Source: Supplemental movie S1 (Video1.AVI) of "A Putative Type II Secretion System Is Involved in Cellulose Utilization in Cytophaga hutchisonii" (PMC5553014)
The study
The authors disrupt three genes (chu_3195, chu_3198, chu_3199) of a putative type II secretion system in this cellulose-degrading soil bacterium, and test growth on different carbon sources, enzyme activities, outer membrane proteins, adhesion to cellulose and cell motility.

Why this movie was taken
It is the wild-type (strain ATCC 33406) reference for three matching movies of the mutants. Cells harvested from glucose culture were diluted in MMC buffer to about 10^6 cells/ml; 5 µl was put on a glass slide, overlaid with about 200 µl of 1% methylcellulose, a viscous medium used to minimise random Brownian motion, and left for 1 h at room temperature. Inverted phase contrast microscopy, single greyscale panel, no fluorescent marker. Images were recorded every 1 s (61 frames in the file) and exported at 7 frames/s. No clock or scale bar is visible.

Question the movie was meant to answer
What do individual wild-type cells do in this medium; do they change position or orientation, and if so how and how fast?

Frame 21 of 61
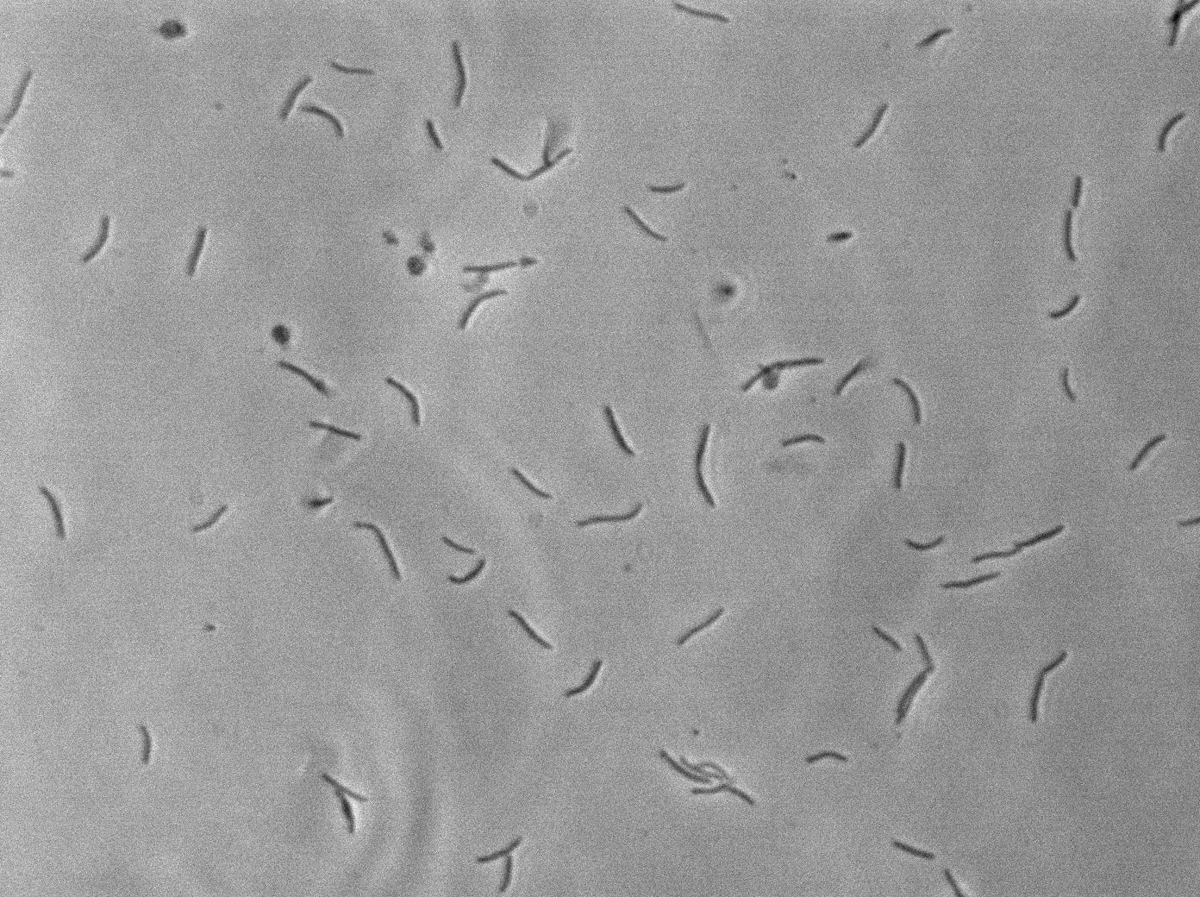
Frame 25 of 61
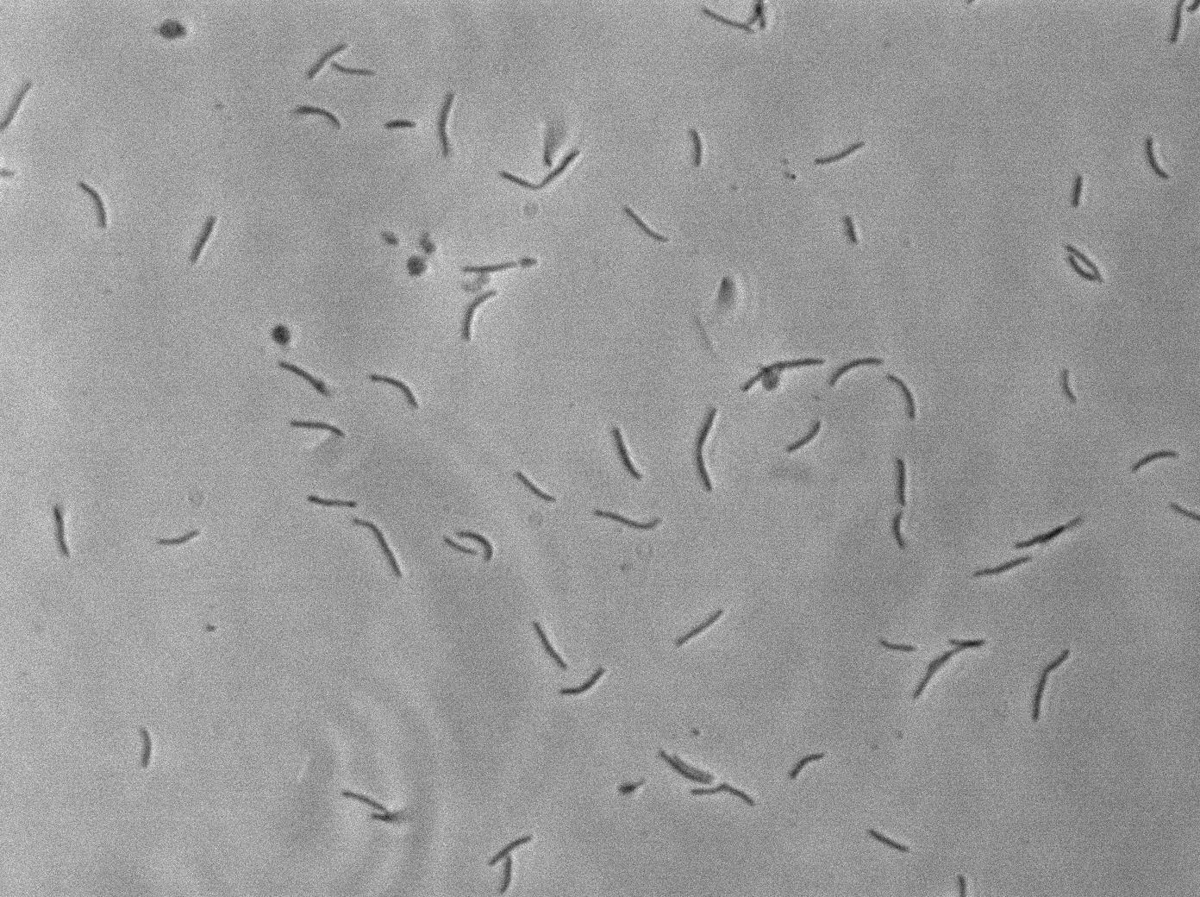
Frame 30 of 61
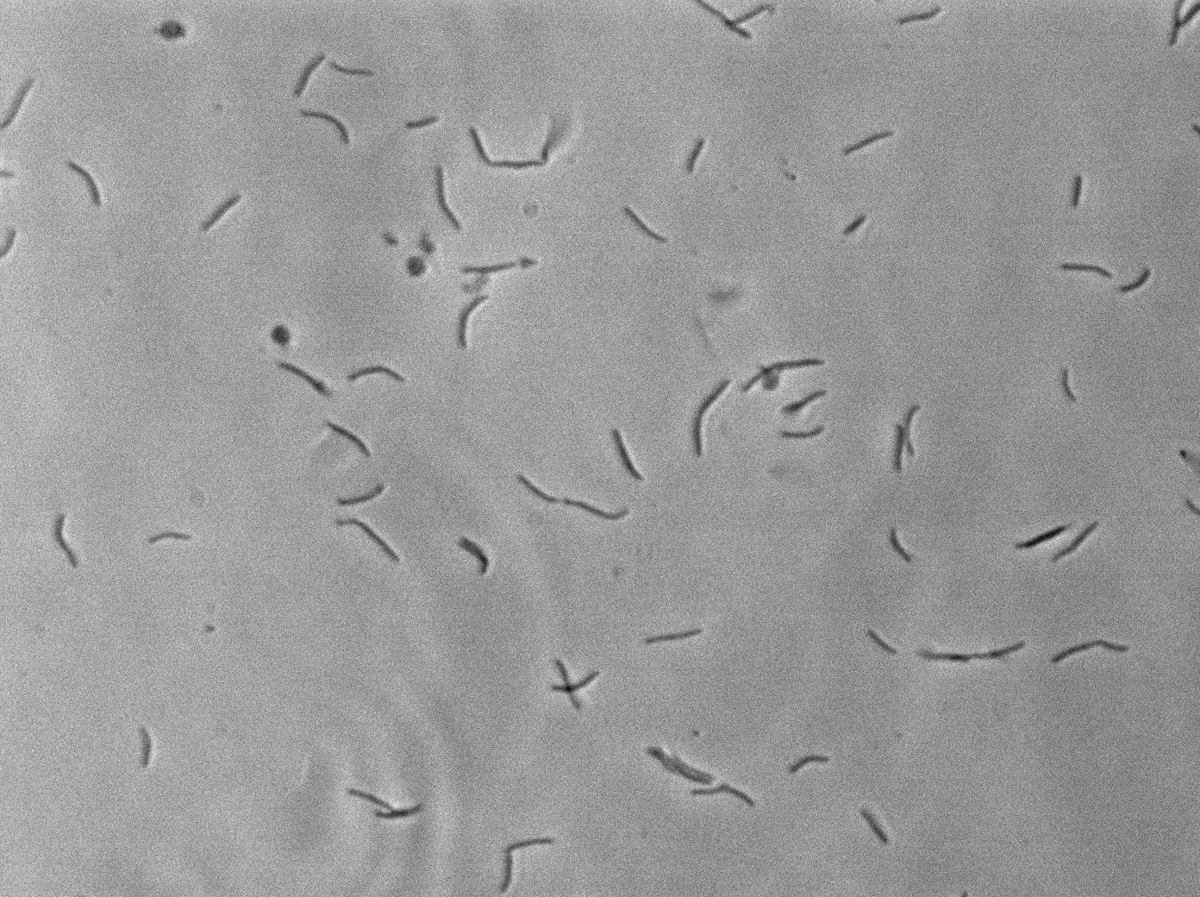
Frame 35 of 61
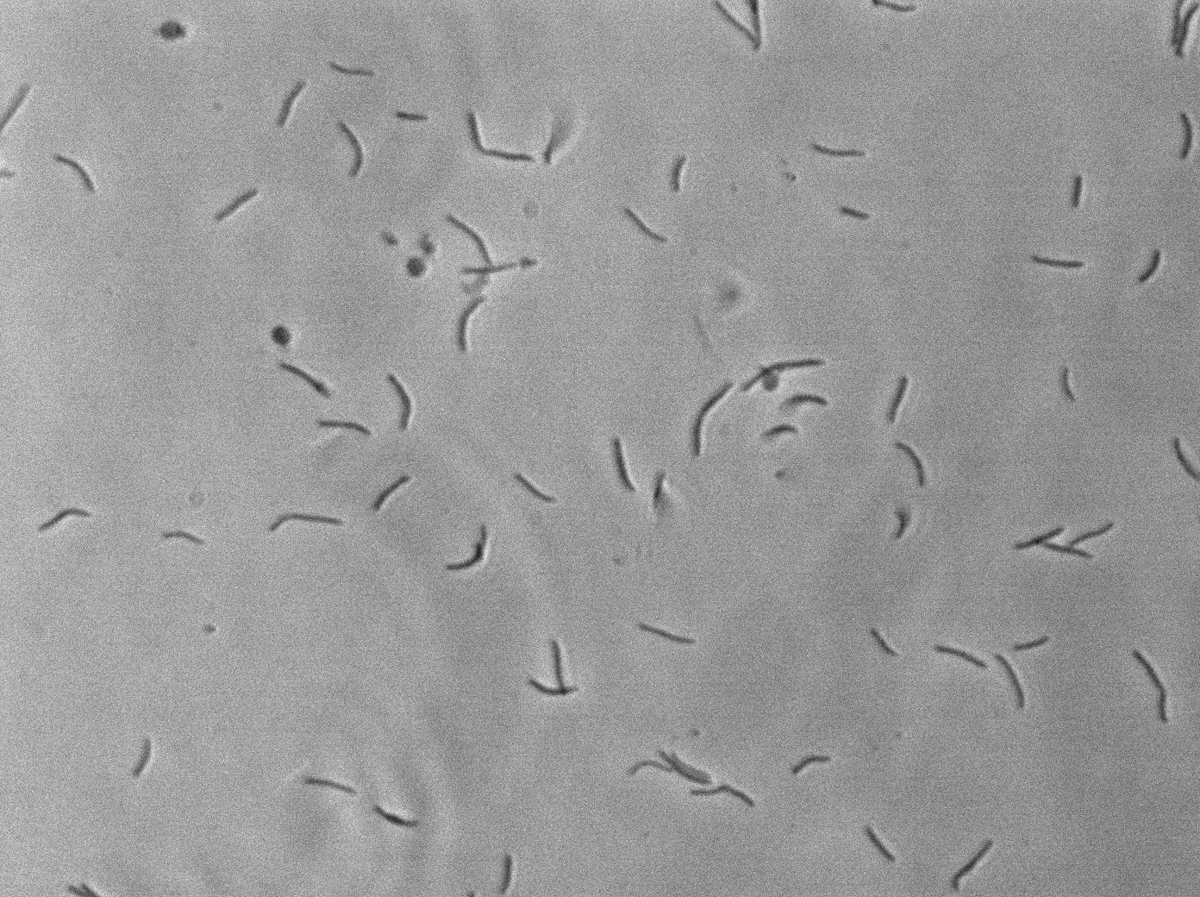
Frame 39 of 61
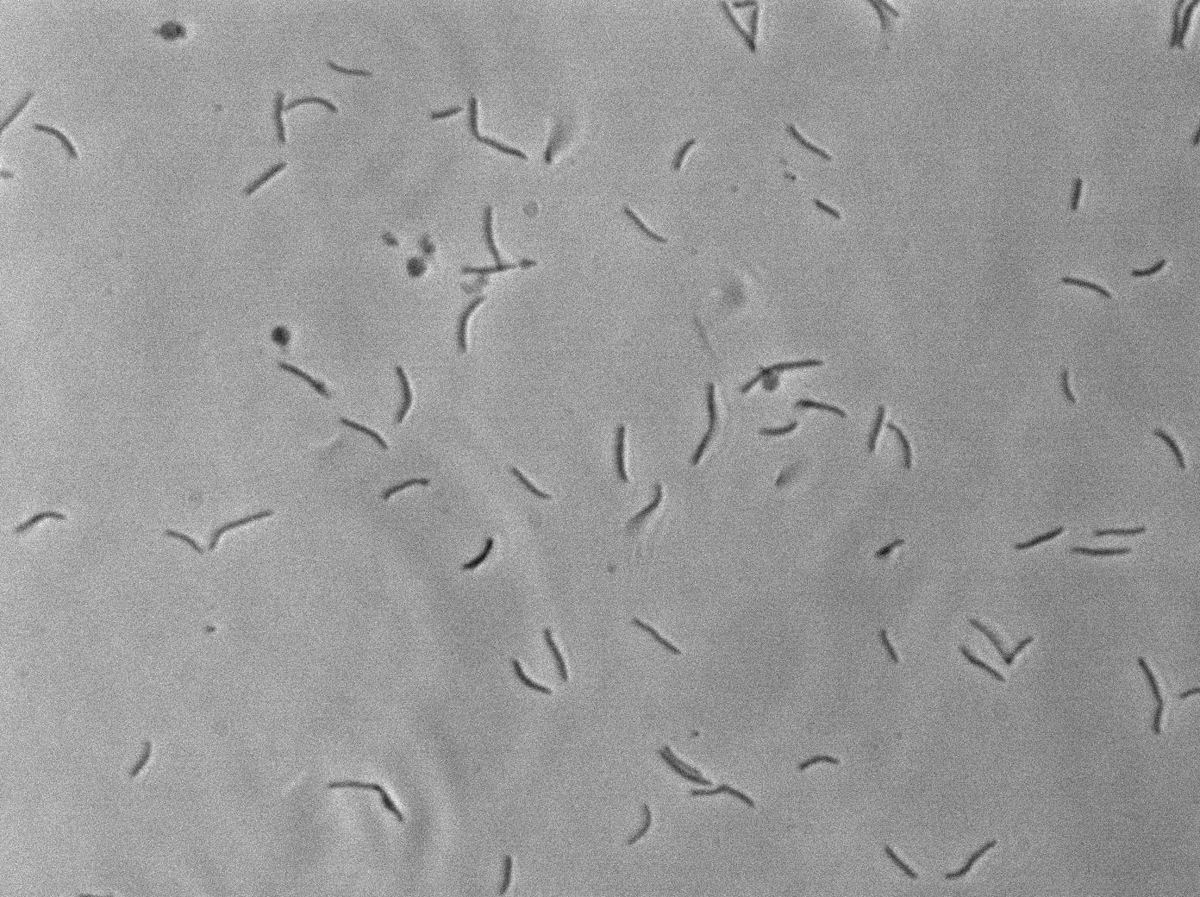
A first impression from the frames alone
Neighbouring cells make slow, opposite runs that hold one direction for about 10 s or more. The summary says travel does not keep its direction from one second to the next, but these two cells seem to. In the frames, the curved cell shifts the same way in almost every sampled frame from about 23 to 39, covering nearly two body lengths, then backs off. From about frame 28 to 39 the hooked cell advances the opposite way in every sampled frame, hooked end first, by nearly two of its own lengths, then stops and stays nearly still. Flow cannot explain opposite runs side by side. Inference: small gliding steps with a persistent bias may be hidden under fast back-and-forth jitter, so a one-second test of persistence would miss them. A random walk can also give a few long runs among many cells, and these two were picked after looking.

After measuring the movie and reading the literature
Wild-type runs are within chance; mutants run longer
Two neighbouring wild-type gliding bacteria really travelled about two body lengths in opposite directions, but across the trackable wild-type cells the direction in one second does not predict the next, so such runs can arise by chance; clear sustained glides appear only in two of the mutant movies.

Cytophaga hutchinsonii glides over surfaces. The reader saw two neighbouring wild-type cells make opposite runs and suggested a lasting direction hidden under jitter. Not testable here: motor inhibition, a non-gliding strain, a second wild-type movie.

The movements are seen. Followed every frame with drift removed, the hooked cell advances 138 px, about two lengths, from frame 30 to 39 without a backward step. It reverses once, rests, then continues to frame 55. The curved cell gains 87 px from frame 22 to 39 but steps back several times, which skipped frames hid. Still cells jitter 0.6 px, and there is no flow or neighbour coupling.

The proposed meaning fails in wild type. In 35 long tracks, step autocorrelation along the body is 0.036 ± 0.044 at one second; axial mean squared displacement is near linear from 1 to 10 s. One of 31 cells, the hooked one, falls below p = 0.05: unusual alone (p = 0.003-0.027), unremarkable after picking. The curved cell's run is ordinary (p = 0.14-0.54). Long tracks favour cells that stay put, so I added 123 short wild-type tracks: 192 of 384 consecutive step pairs keep direction, exactly half.

The test does find persistence where it exists. In short tracks of the chu_3195 and chu_3198 movies, 257 of 386 and 222 of 364 pairs keep direction; chu_3199 gives 273 of 555. Frames show one cell in each of the two movies gliding one way for about ten seconds. A planted 6 px/s bias is also found, but 2-3 px/s would be missed.

Evidence against my reading: sustained glides in these mutants make a rare wild-type runner more plausible; two short wild-type tracks and one 15-frame track also run one way; two wild-type runs reach 10 steps where 0.8 are expected. Pooling four movies gives a small positive autocorrelation (0.050 ± 0.023), and loose linking gives 6 of 144 cells below p = 0.01, five of them in those two mutants. With one movie per strain, I do not assign the difference to genotype.

Steps lie 96-98% along the body axis, consistent with active gliding (inference); why cells reverse is untested. The paper says motility shows 'no apparent difference' and gives no track data. Long or straight glides with turns are described in Flavobacterium. Verdict: real movement, but wild-type persistence is not shown.

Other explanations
1. Persistent bias in wild-type cells generally (reader's idea). Against: both track sets at 0.50 same-sign, near-linear MSD, planted-bias test. As strong as ~6 px/s: about 3%. Weaker (4 px/s or less): about 15%, not excluded.
2. The hooked cell is a genuine minority runner. For: its p = 0.003-0.027, autocorrelation 0.22, two same-way bouts over frames 30-55, and sustained glides demonstrably exist in this species and assay (chu_3195, chu_3198). Against: only 1 of 31 WT cells below 0.05, about what chance gives; bend and length do not predict persistence (rho -0.06, -0.06; p > 0.4). About 35%.
3. Flow or stage drift. Against: opposite directions, still cells fixed, mean step near zero. Below 1%.
4. Identity swap. Against: shapes continuous in every frame. About 2%.
5. Neighbours couple their directions. Tested: mean cosine between steps of cells closer than 100 px is 0.008 ± 0.046 (254 pairs) in WT, -0.015 to 0.029 elsewhere. No general coupling; for this pair untestable. About 2%.

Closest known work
Nearest: PMC5553014 (source, opened in part) and PMC7906972 (opened in part; C. hutchinsonii WT 'vigorously glide' on glass, sprA and sprT mutants do not): same organism gliding, no direction statistics in passages read.
PMC12239597 (opened in part): F. johnsoniae, 'long gliding movements, interspersed with sudden turns', motor rotates both ways; other species.
PMC5879114 (opened in part): F. columnare glides straight, occasionally pivots on one end and changes direction.
PMC8986121 (opened in part): F. johnsoniae glides at 1.7 µm/s, stopped by CCCP.
PMC9870892 (opened in part): F. johnsoniae rolls as it advances; SprB mid-cell U-turns are rare.
PMC8564354 (opened, no matching passage).
Left as new: only the run statistics themselves for C. hutchinsonii, which I did not find in these searches. Sustained gliding itself is known in the phylum.

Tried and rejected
Could not be run: inhibitor, non-gliding mutant, replicate wild-type movie, faster sampling. Run: drift correction and still-cell noise floor; link distances 32 and 50 px, ambiguous links dropped; autocorrelation, axial and 2D MSD, run lengths, 9-, 16- and 25-step windows against shuffles and sign flips; planted bias; common flow; neighbour coupling; length and bend; short tracks of 4-14 frames. My first draft used only tracks of >=15 frames and said all mutants showed no or very weak persistence; short tracks showed that was wrong for chu_3195 and chu_3198, and it was withdrawn. Steps above 50 px and cells in contact remain untracked.

